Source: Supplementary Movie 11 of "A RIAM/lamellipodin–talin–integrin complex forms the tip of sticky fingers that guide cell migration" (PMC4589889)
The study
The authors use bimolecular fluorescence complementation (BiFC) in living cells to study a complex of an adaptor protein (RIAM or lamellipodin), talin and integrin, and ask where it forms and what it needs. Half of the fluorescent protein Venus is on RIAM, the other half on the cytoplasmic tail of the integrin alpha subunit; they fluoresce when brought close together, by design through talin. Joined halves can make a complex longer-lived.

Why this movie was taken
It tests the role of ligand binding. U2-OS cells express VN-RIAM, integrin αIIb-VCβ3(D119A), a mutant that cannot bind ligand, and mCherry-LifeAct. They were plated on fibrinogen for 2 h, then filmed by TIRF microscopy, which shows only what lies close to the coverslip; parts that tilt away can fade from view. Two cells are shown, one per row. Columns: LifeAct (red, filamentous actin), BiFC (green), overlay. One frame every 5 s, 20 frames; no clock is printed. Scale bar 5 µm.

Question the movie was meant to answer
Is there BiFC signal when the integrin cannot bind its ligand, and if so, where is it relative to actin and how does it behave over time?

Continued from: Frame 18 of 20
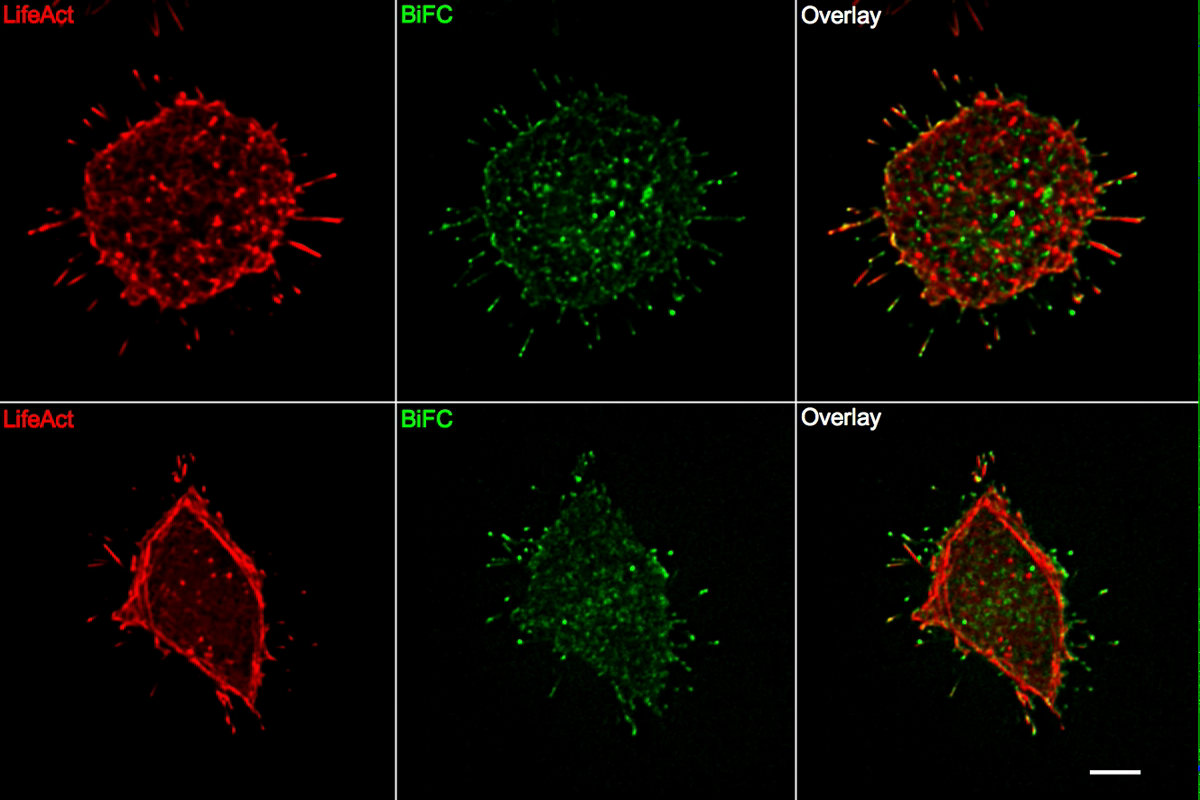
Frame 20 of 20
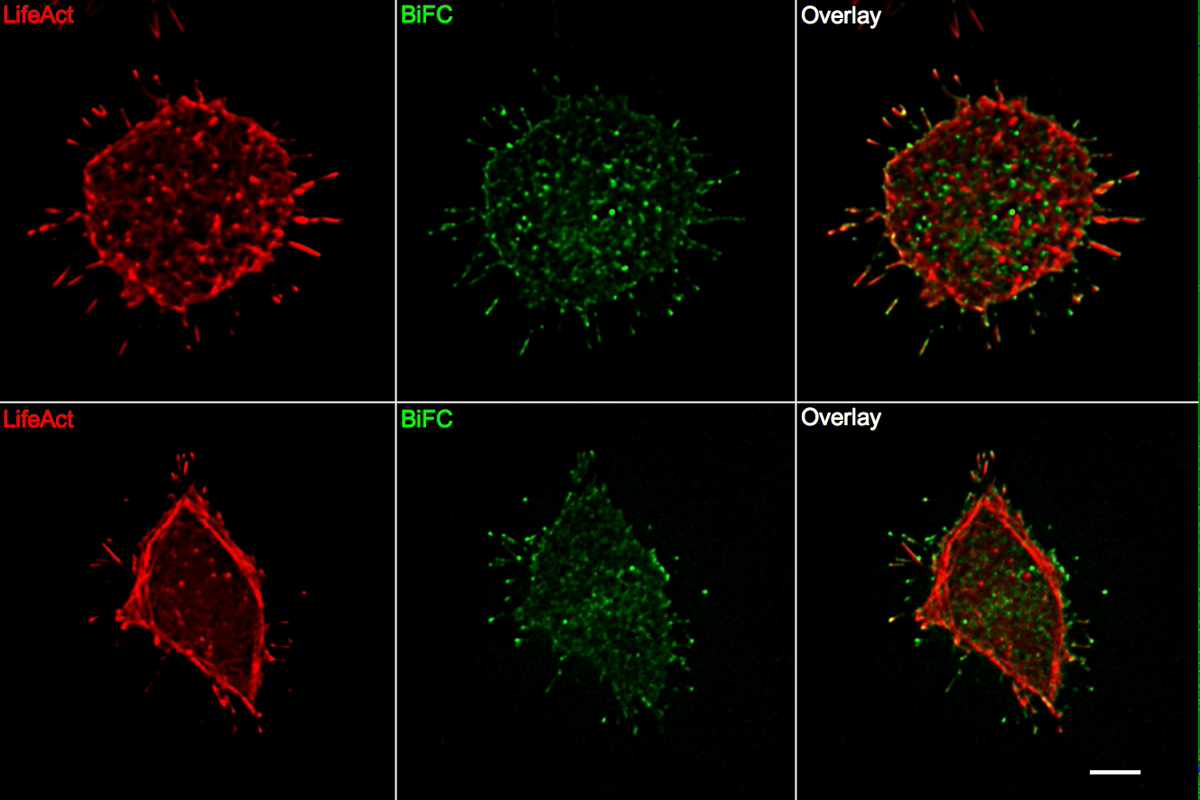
The RIAM-integrin complex ends the movie at many finger tips, although the mutant integrin cannot grip fibrinogen, while the fingers keep remodelling. On the upper cell's right flank, two fingers gain LifeAct signal near their bases while their ends barely move, so shafts are filling with filaments or settling toward the coverslip rather than extending. At its upper left, two adjacent fingers now meet at their bases in a V, and another finger that looked detached shows a thin, curved shaft running back to the cell, direct support for shafts that lie outside the TIRF field or hold few filaments. The lower cell's recently appeared right-flank BiFC tip disappears within 5 s, while an older tip nearby stays; its new lower-left finger dims and then returns with BiFC beads reaching the cell edge, so lifting fits better than retraction for that one.

The bright BiFC cluster beneath the upper cell vanishes within 5 s while a neighbouring punctum stays, so the cluster probably moved, dispersed or changed depth.

Across the roughly 95 s filmed, no large adhesion plaques form. Since the second frame BiFC has declined by nearly 40% in both cells with little change in LifeAct, so Venus bleaching probably hides any slow change in complex number. Ligand binding by this integrin is therefore dispensable for the BiFC signal and its tip localisation; talin's role, and whether engagement stabilises the complex, need comparison cells.

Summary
In the usual model, RIAM brings talin to the membrane, talin binds the β3 tail, and integrin is activated from inside the cell. Here, RIAM and the ligand-binding mutant αIIbβ3 are already close enough at 0 s to give BiFC, concentrated at the tips of many thin, filopodia-like actin fingers. The fingers remodel independently through 95 s. In the upper cell, a lower-right finger and its BiFC tip advance together by about 1.3 µm between 40 and 70 s, near 0.04 µm/s. On the right flank, one finger dips onto its neighbour by 30 s; the neighbour lengthens slowly, and an apparent 1 µm jump at 45 s is mostly a separate tip coming back into line. At the lower cell's pointed upper end, an actin patch collapses between 30 and 40 s, a bent finger links to the cell by 70 s and loses that link by 80 s, while BiFC stays at distal ends. Polymerisation balanced against retrograde flow probably drives the slow changes; many abrupt ones fit movement in height. Puncta beneath the cells mostly lie apart from actin. No large adhesion plaques form.

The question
Yes, BiFC signal is present in both cells although the mutant cannot bind ligand. It marks many actin-finger tips, some shafts and ventral puncta (clear in frame 1). Tip signal recurs through frame 20 and moves outward with extending fingers (frames 1 to 5 and 9 to 15). Presence and location are therefore answered clearly for these two cells; behaviour is answered partly, because fingers leave the TIRF field, Venus probably bleaches and joined Venus halves may prolong association. In the related movie of ligand-competent αIIbβ3 with RIAM (Supplementary Movie 1), BiFC also sits on an advancing finger tip, in a large spread cell with stress fibres that these two cells lack. That supports a shared location, but different cells and displays cannot show whether ligand binding changes amount, lifetime or stability. This movie also does not test talin dependence or integrin activation.

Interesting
First, tip BiFC and LifeAct vary separately. One left-flank finger of the upper cell loses nearly all its LifeAct between frames 9 and 14 while its BiFC tip stays in place, and a bright BiFC spot on the right flank stays within about 0.1 µm for all 20 frames as actin passes it by about 2 µm. Complex may remain in membrane held at the coverslip, perhaps by endogenous integrins, while filaments come and go. The positions are certain and the cause unknown, and the fixed spot could be a deposit; a membrane marker, three-dimensional imaging and blocking of endogenous integrins would help.

Second, BiFC forms beads along several shafts (frames 9 and 18). Complexes might travel with retrograde flow or a motor, or sit in membrane swellings. Myosin X is an obvious candidate motor, but in other work on U2-OS cells it helped activate integrins at filopodia tips without being needed to transport them [PMC8456781], and RIAM itself was spread evenly along filopodia [PMC10022686], so the tip enrichment here may report where the complex forms. The beads are clear, but transport is a guess; faster imaging with kymographs, myosin X depletion and a membrane marker would separate these.

Third, two bright puncta beneath the lower cell hold their places from frame 1 to frame 20, while several beneath the upper cell come and go. There may be a stable clustered pool alongside mobile vesicles. Persistence is fairly certain, identity unknown; test with clathrin and endosome markers, surface integrin labelling and split-Venus controls lacking the RIAM-talin interaction.

